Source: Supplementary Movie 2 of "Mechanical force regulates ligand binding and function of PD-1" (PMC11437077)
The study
The authors ask whether mechanical force matters for how the immune checkpoint receptor PD-1 binds its ligands PD-L1 and PD-L2 and signals, using T cells, Jurkat reporter cells and CHO cells made to express PD-1.

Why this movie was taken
It belongs to the experiments using DNA-based molecular tension probes. A CHO cell overexpressing PD-1 is placed on glass carrying probes coupled to PD-L2. Each probe has a DNA hairpin holding a Cy3B fluorophore next to a quencher; a pull above 4.7 pN unfolds the hairpin and lets Cy3B fluoresce. Left panel (grey): reflection interference contrast microscopy (RICM), which shows where the cell is close to the glass. Right panel (pseudo-colour): Cy3B fluorescence, described as TIRF in the movie legend (the main text says epi-fluorescence for this experiment); the colour scale is not explained. The printed clock runs from 0 to 30 min over 31 frames. No scale bar is given.

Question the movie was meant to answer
Does the cell pull on PD-1–PD-L2 bonds with forces above 4.7 pN, and if so when and where, relative to its contact with the glass?

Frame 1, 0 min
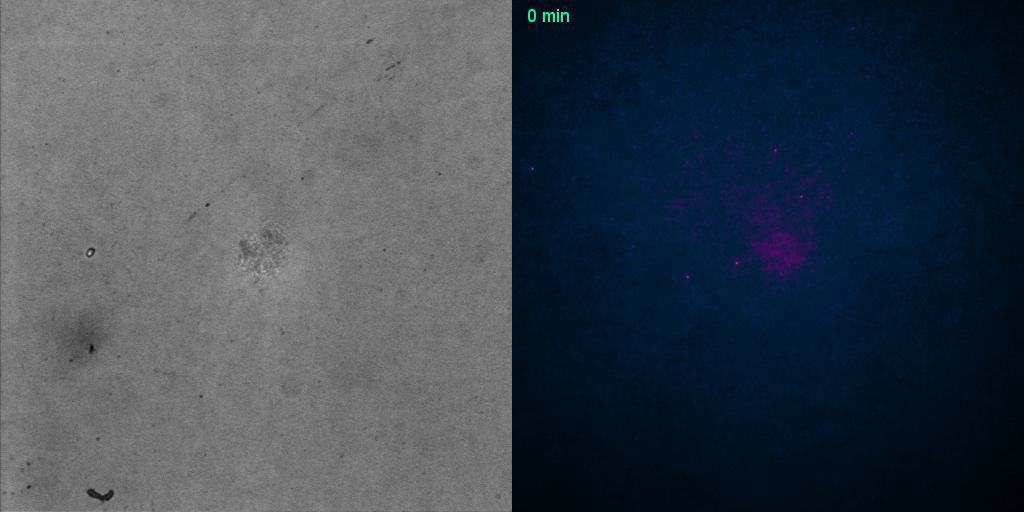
The CHO cell has just begun to touch the glass, and its PD-1 can now meet PD-L2 fixed on the DNA probes. Binding alone should leave a hairpin folded and Cy3B quenched. To open it, the cell must pull on PD-1 while PD-L2 stays anchored and the bond holds, with more than about 4.7 pN on a single probe. In other adherent cells such pulling comes from actin flow and myosin contraction, or from membrane being drawn away from the surface; which acts on PD-1 here is unknown. Hairpins generally refold when released, so Cy3B should report bonds under load at that moment, not all bonds formed.

At 0 min the cell has a small, mottled RICM footprint, suggesting that its underside approaches the glass unevenly and has not yet spread. Cy3B is already slightly raised in a matching patch, so a few PD-1–PD-L2 bonds may be under tension. The signal is faint and diffuse, though, and a weaker haze extends beyond the footprint on one side, so cell autofluorescence or uneven background could contribute. The isolated bright points outside the contact are probably unquenched probes or aggregates. The test is whether Cy3B strengthens and follows the contact as it grows.

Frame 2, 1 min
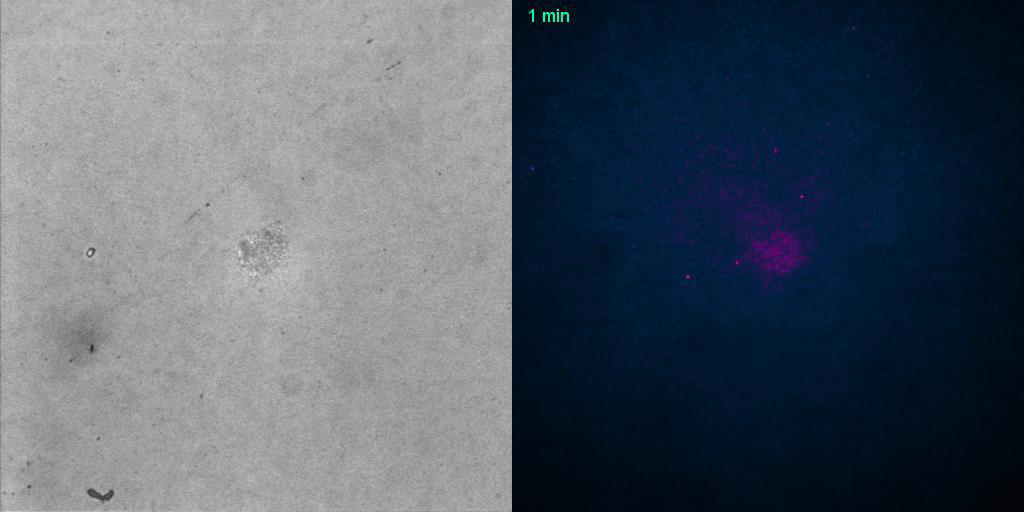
The cell is probably putting more PD-1–PD-L2 bonds under load within the contact it already has, before it spreads much. Cy3B rises modestly beneath the cell and now forms a more compact patch with a clearer edge. The RICM footprint stays about the same size and remains mottled; the brightening across the whole grey panel is illumination, not a change in adhesion. Because each hairpin opens at a threshold, a brighter patch suggests more probes held open at once, not a harder pull on each. More bonds may be forming as PD-1 meets fresh ligand, or more of the existing bonds may now be carrying force; the movie cannot separate these.

The haze outside the footprint also rises, but by less than half as much as the patch, so shared excitation or background accounts for part of the gain and contact-linked Cy3B probably for the rest. Slightly sharper focus or the cell body settling closer to the glass could contribute too.

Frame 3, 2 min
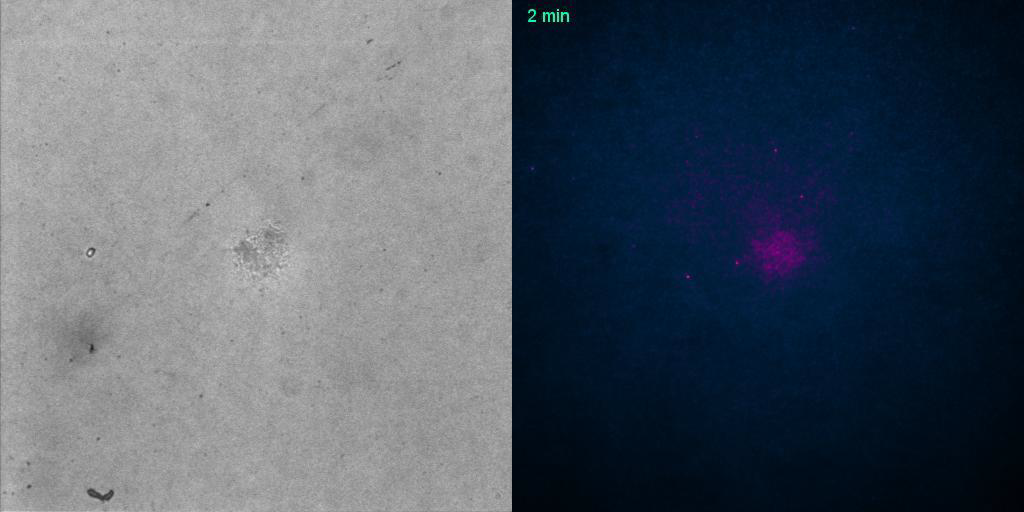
The cell's underside seems to be settling more closely onto the ligand surface, and more of its PD-1–PD-L2 bonds are probably coming under load there. In RICM, parts of the speckled footprint have merged into small, more evenly dark patches, mainly toward one side, while its outline widens only slightly, by about a tenth. Closer membrane would let more PD-1 reach PD-L2, and bonds that form could in turn hold the membrane down.

Cy3B beneath the cell rises slightly again and fills in more evenly, with no bright rim or separate clusters. Open hairpins therefore appear scattered across the contact, rather than concentrated at its edge as might be expected if a spreading margin did most of the pulling. The probes are fixed to the glass, so membrane approach alone should not unquench them, although it could add some autofluorescence. The haze beyond the footprint stays about the same, so it is more likely background than tension.

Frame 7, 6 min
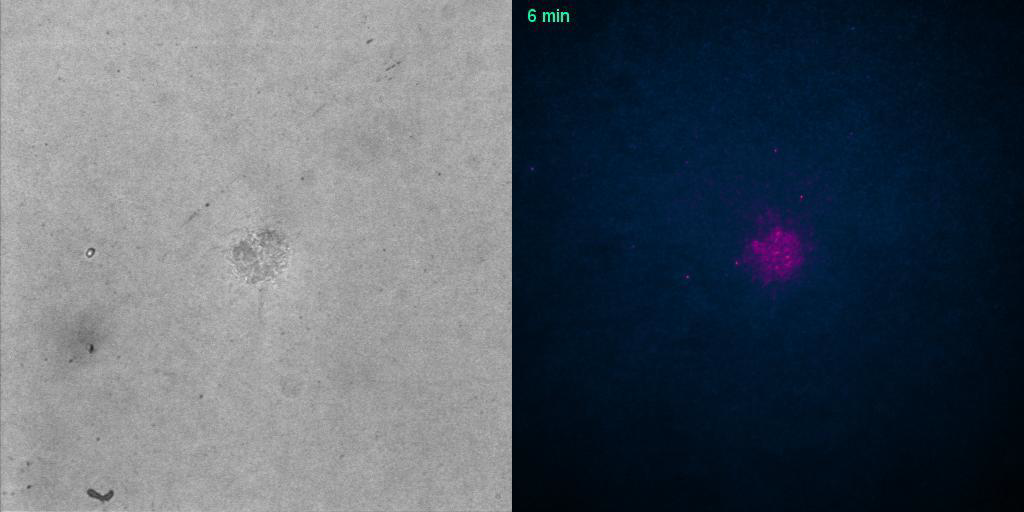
The cell is spreading and pressing closer while it loads more PD-1–PD-L2 bonds, and it does so unevenly across the contact. Cy3B climbs gradually beneath the cell, and by 5–6 min the smooth patch shows small brighter spots, some inside and some near its edge. The probes cannot move along the glass, so this pattern must come from the cell, probably from local crowding of PD-1 or from points where membrane or actin pulls harder. Focus is unlikely to explain it fully, because isolated probe spots were already sharp at 2 min, when the patch looked smooth.

The RICM footprint darkens, becomes rounder and widens by roughly a fifth, so new contact and load build together. A thin dark line starts as a stub at 3 min and is clear from 5 min, probably a fine process close to the glass. A faint Cy3B streak lies along its base from 4 min, so PD-1 may be pulled there as well.

The haze outside weakens at 5–6 min together with the far background, which points to lower excitation or background; the patch brightens in spite of it.

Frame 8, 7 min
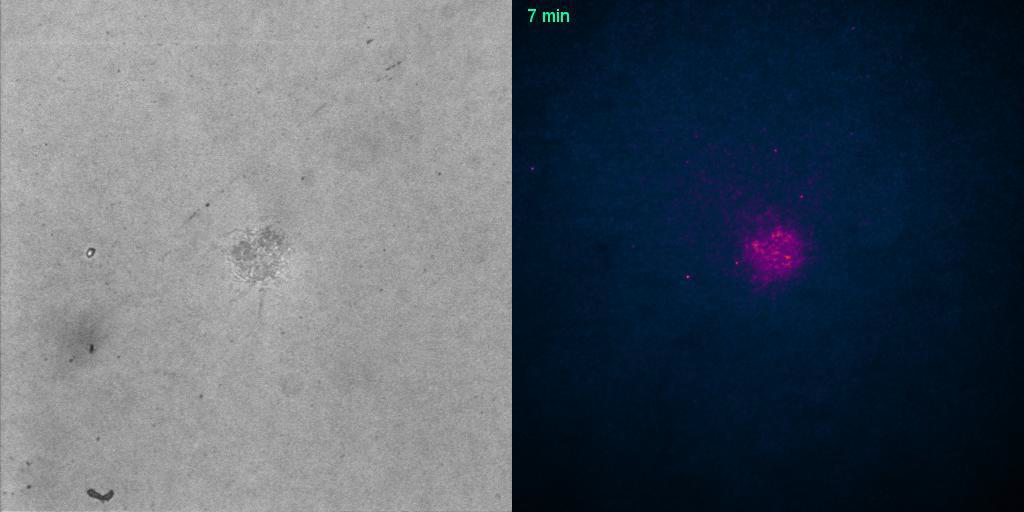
The cell is concentrating PD-1–PD-L2 tension at a few sites within its contact. Cy3B brightens across the footprint, but the haze and the far background rise in the same minute, so most of the overall gain is probably shared excitation or background. The small clusters are better evidence of loading. Two of these, near the margin, build on spots already bright at 6 min, so those sites have held or renewed load for at least a minute; another stands out further inside. More hairpins are probably open together there, either because PD-1 is locally dense or because actin pulls harder at those points. A uniform change in excitation could raise all sites together but would not by itself create clusters. Turnover of individual bonds cannot be seen.

RICM shows little widening in this minute. A second, very faint line now reaches out from the margin, perhaps another fine process, with no clear Cy3B along it. The first process keeps its faint Cy3B streak.

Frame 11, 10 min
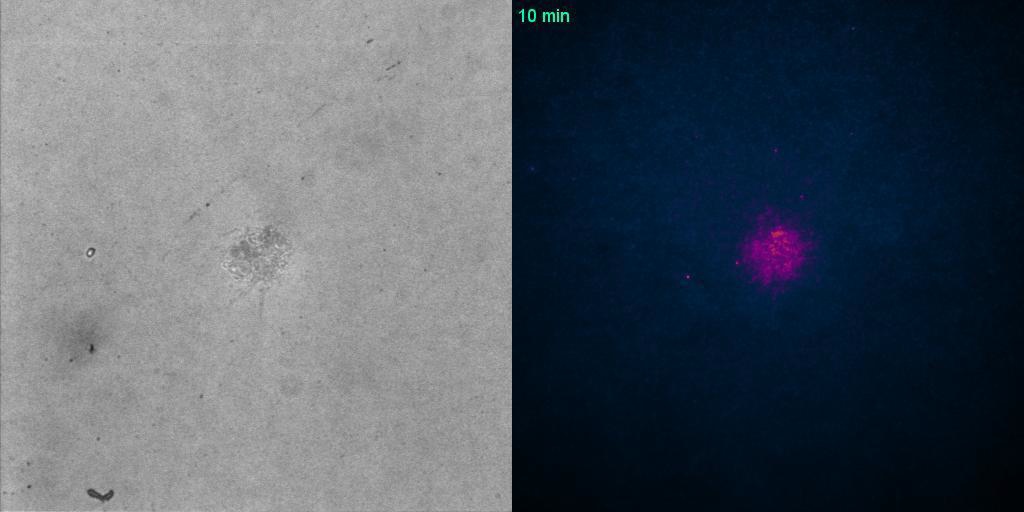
The cell is moving its PD-1–PD-L2 tension between sites while total load rises slowly. Two clusters prominent at 7 min, one near the margin and one on the opposite side, lose their lead by 10 min, whereas a third near the margin has merged into the brightest, most compact site. Because the ranking of sites changes, this is not just a dimmer frame. Hairpins generally refold when released, so the faded sites have probably lost load through bond rupture, local relaxation or PD-1 moving away, or have been overtaken by their surroundings. The lasting cluster probably keeps replacing loaded bonds, though bleaching could contribute to local dimming.

The RICM footprint hardly widens overall, though one side shows a bright-fringed margin at 10 min, and it stays speckled, so its membrane still touches unevenly. The Cy3B streak along the base of the fine process persists and is clearest at 9 min, so that process probably also pulls on PD-1.

The haze strengthens at 9 min and nearly vanishes by 10 min, in step with the far background, so the overall dimming of the patch at 10 min is probably shared excitation or background rather than release of bonds.

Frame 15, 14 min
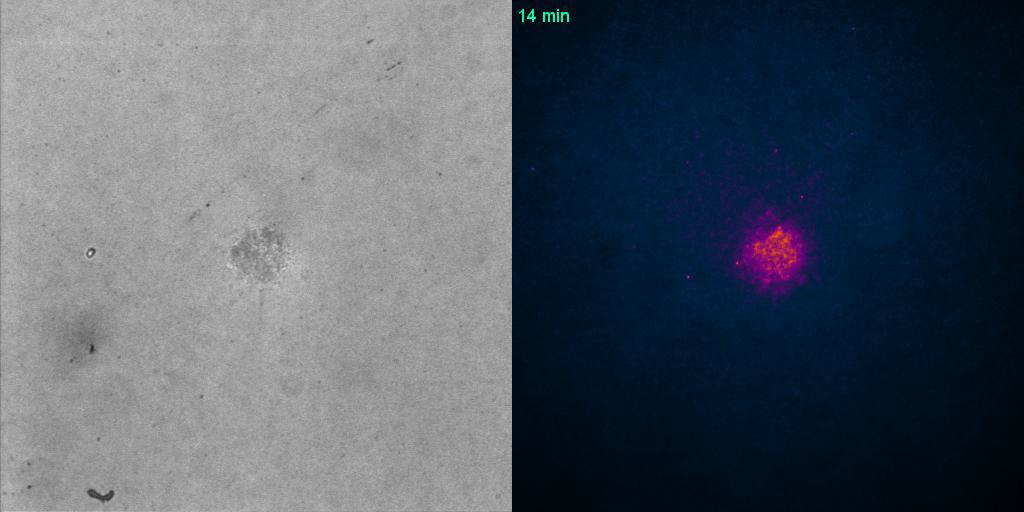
The cell is now probably loading PD-1–PD-L2 bonds across most of the central contact, with the marginal site still among the brightest. Cy3B seems to waver from 11 to 13 min and jump at 14, but the haze and the far background dim and recover with it, so the jump itself is mostly shared excitation or background. Comparing 9 and 14 min, when the background is equal, the center is brighter by about a quarter on the display scale. Load has therefore grown gradually over these minutes rather than in one step. The marginal cluster that stood out at 10 min dims at 13 min with everything else, yet remains the leading site throughout, so load there is held or renewed for several minutes.

At 14 min many small bright spots fill the interior, inside a dimmer periphery. The RICM footprint does not widen but becomes slightly darker, so closer membrane may be letting more PD-1 engage and carry load. The central pattern argues against pulling mainly by an advancing edge. The Cy3B streak on the fine process persists.

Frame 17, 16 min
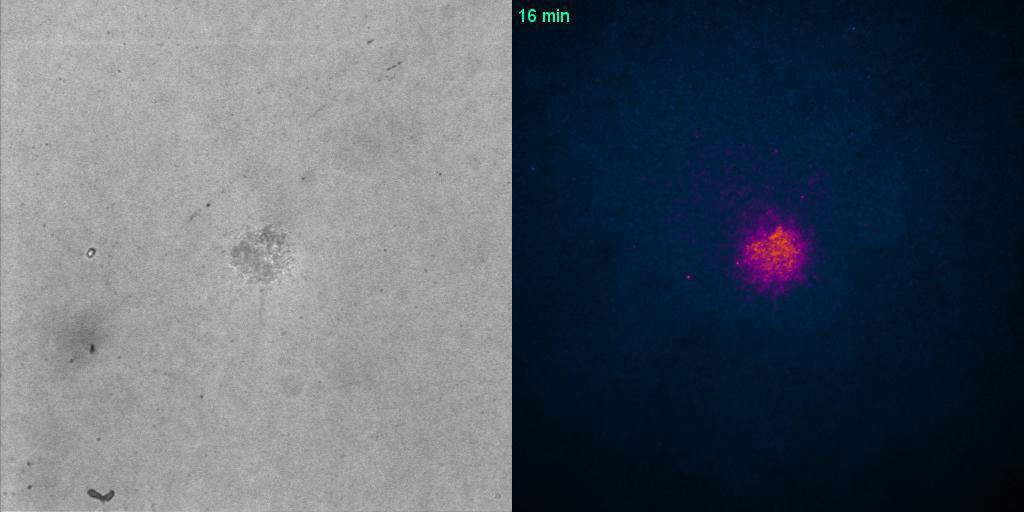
The cell is sustaining PD-1–PD-L2 tension across the central contact and extending it slightly to more sites there. Cy3B holds its 14 min level through 15 and 16 min, with a small further gain while the background stays the same. Fine bright spots now fill gaps between earlier ones and reach further toward one side, while the periphery stays dimmer. Since open hairpins generally refold on release, the cell must be keeping bonds loaded or replacing those that break; probably more probes are open at once.

The RICM footprint changes little and remains speckled, so spreading is not needed to explain the added load. The haze outside and the isolated probe spots do not brighten, which argues against a general rise in excitation or background. Slightly softer focus could contribute to the more even filling. The Cy3B streak along the fine process is clearest at 15 min and a little fainter at 16, but it is still there, as is the line in RICM, so any pulling there continues.

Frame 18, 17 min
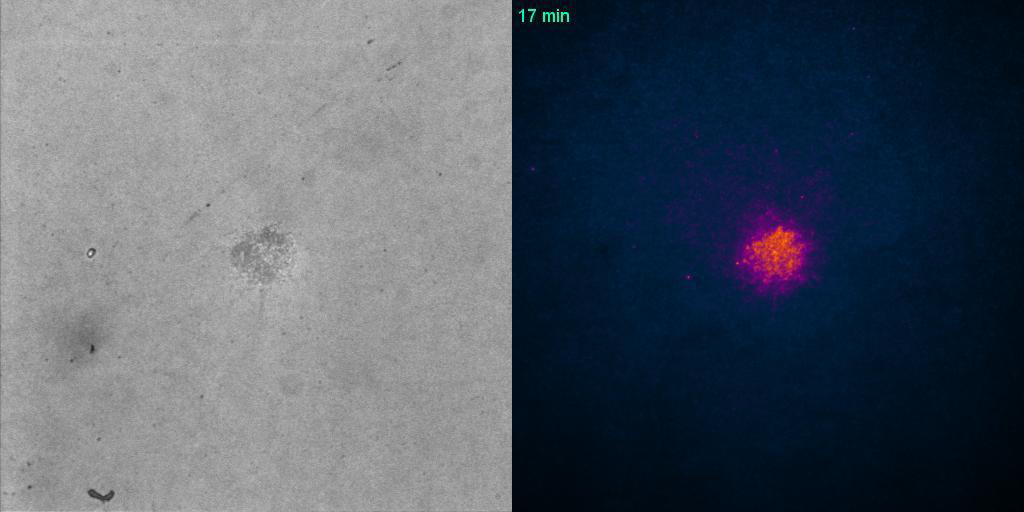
The cell is probably bringing more PD-1–PD-L2 bonds under load, within a contact that is not spreading. Cy3B brightens across the center and extends into what was a dimmer zone toward one side, with fine granules now nearly filling the interior. The haze and the far background are also at their highest, so part of the gain is shared excitation or background, but the center rises more than they would predict. Probably more probes are open at once, through faster loading or longer-lived loaded bonds; hairpin brightness does not tell us whether each pull is stronger.

The RICM footprint keeps its size and its speckled texture. Its smoother dark part lies on the side where Cy3B is weaker, whereas the lighter, less closely apposed side carries more Cy3B. Close apposition alone therefore does not set tension; membrane being drawn upward between attachments could contribute, though that is a guess.

The Cy3B streak along the fine process remains, matching the line in RICM, so pulling there looks sustained.

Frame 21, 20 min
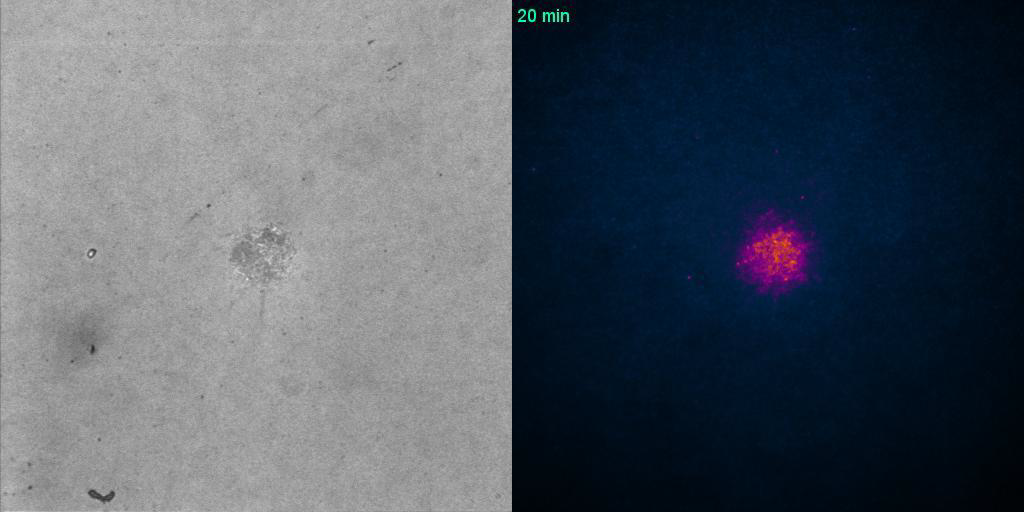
The cell is holding PD-1–PD-L2 tension across most of its contact, and its load has probably not fallen despite the dimmer frames. Cy3B dips at 18 min, partly recovers at 19 and falls again by 20, but the haze and the far background rise and fall in step, so this wavering is mostly shared excitation or background. At 20 min the center matches its 16 min brightness although the background is about a quarter lower, which suggests that at least as many probes are open, and probably more. The patchier center and dimmer gaps between granules may still mark sites where bonds broke or relaxed faster than they were replaced; bleaching could add to them.

The RICM footprint keeps about its size and its speckles, so the underside is still uneven rather than flattened, although the smooth dark lobe on one side has darkened a little. The fine process is clearer in RICM at 20 min, and its Cy3B streak persists, faint in the dimmer frame, so it probably remains close to the glass with some bonds loaded.

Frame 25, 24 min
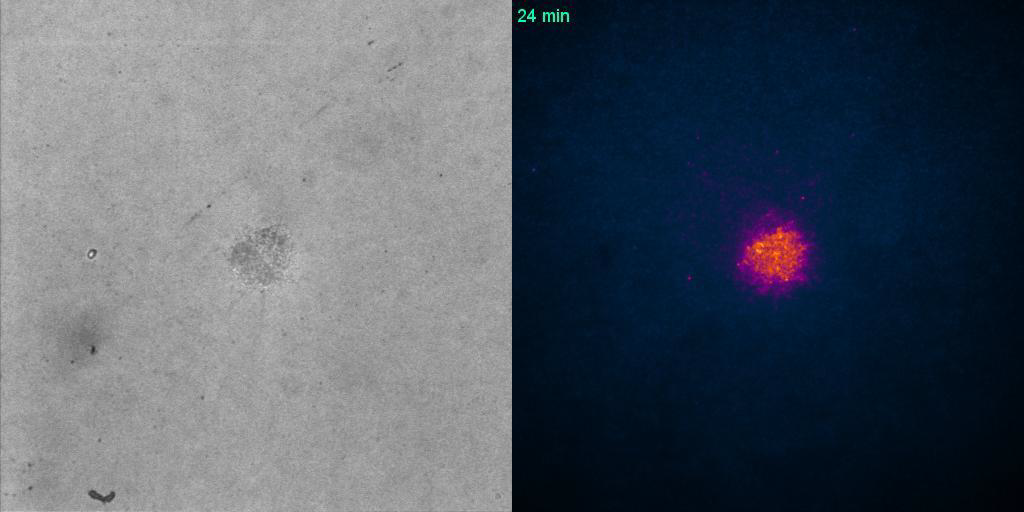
The cell is still raising the number of PD-1–PD-L2 bonds held under load, gradually, and is extending it to a side that lagged. Cy3B is dim at 21 min and then climbs through 23 and 24, but the haze and the far background make the same swing, so most of that climb is shared excitation or background. At similar background the center is nonetheless about a quarter brighter at 24 min than at 16 on the display scale. The gain includes the side that was weaker at 17 min: a cluster emerges there at 21 min, even in the dim frame, and some of the brightest granules lie there by 24. Load has therefore spread into close contact that carried less before, which suggests that apposition comes first and pulling catches up later.

The RICM footprint does not widen, but it loses many of its bright speckles and looks more evenly dark. The underside has probably settled closer to the glass, letting more PD-1 bind and be pulled. The fine process weakens in RICM by 24 min but is still detectable, as is its Cy3B streak, so it may be partly lifting rather than lost.

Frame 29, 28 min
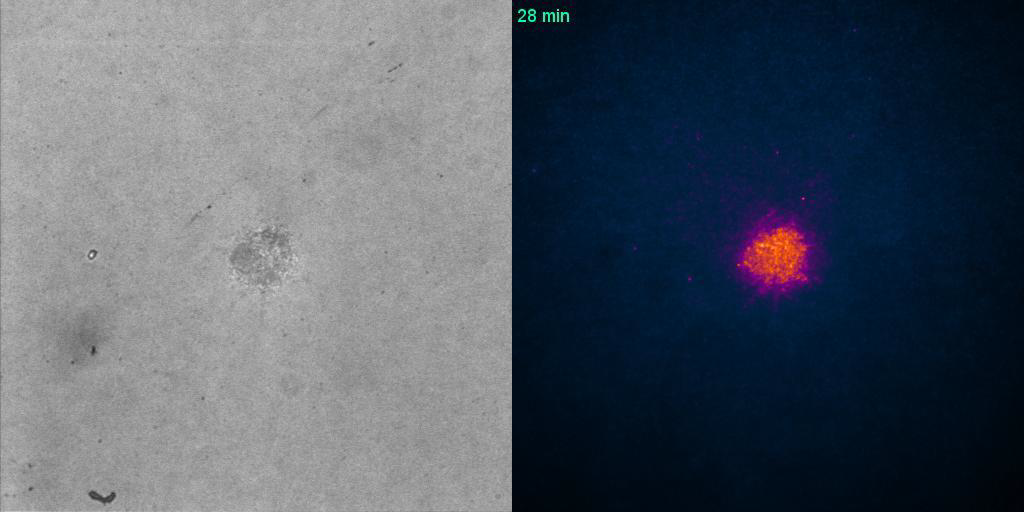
The cell is keeping many PD-1–PD-L2 bonds loaded and has probably extended that load to a few more sites within its contact. Cy3B dips at 26 min, recovers at 27 and by 28 fills the interior more evenly than at 24, reaching further toward the lower margin. The haze and most isolated probe spots fade and return with the dip, so it was probably shared excitation, background or focus rather than mass release of bonds. At 24 and 28 min the haze is similar, so the small net gain is more likely to be real; it lies mainly on the lower side and opposite the smooth dark lobe, where Cy3B holds level.

The RICM footprint widens by at most about a tenth. The closer settling seen at 24 min has held: the footprint stays as dark overall and the lobe on one side stays smooth, while a few bright speckles return on the opposite side, where Cy3B stays strong. Sustained tension therefore does not require an evenly flat underside. Membrane held up between attachments could pull on PD-1, though actin could do the same. Besides the streak on the main process, short, faint Cy3B streaks at the lower margin hint at some pulling on other fine processes.

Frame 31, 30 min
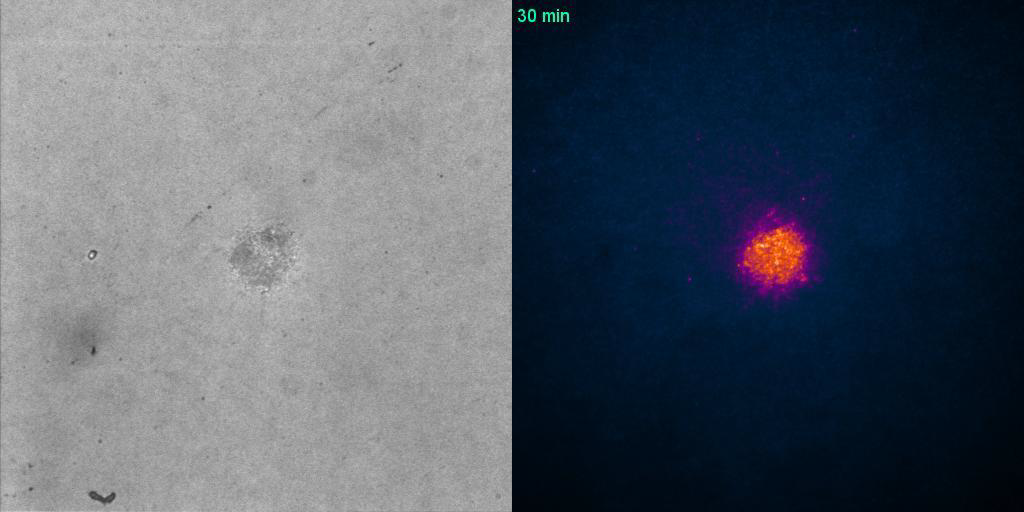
The cell ends the movie still pulling on many PD-1–PD-L2 bonds, with slightly more probes probably open in the central contact. Cy3B dips at 29 min together with the background, then by 30 is brighter and more granular, closing dim gaps toward the lower side. One bright granule on the upper left persists through all three frames, so load there is held or renewed; another near the center stands out only at 30. The background is the same at 28 and 30 min, but the gain is only about 5% on the display scale, close to earlier flicker.

The RICM footprint keeps its size and its speckles over these two minutes, so any added load builds without further spreading or flattening. The fine process and its Cy3B streak are both faint but still present.

Over 30 min, then, the cell does appear to pull above 4.7 pN, starting faintly at contact and growing almost steadily once shared flicker is set aside, mainly beneath the cell rather than at a leading edge. Without a non-binding or actin-blocked control here, the source of force stays open.

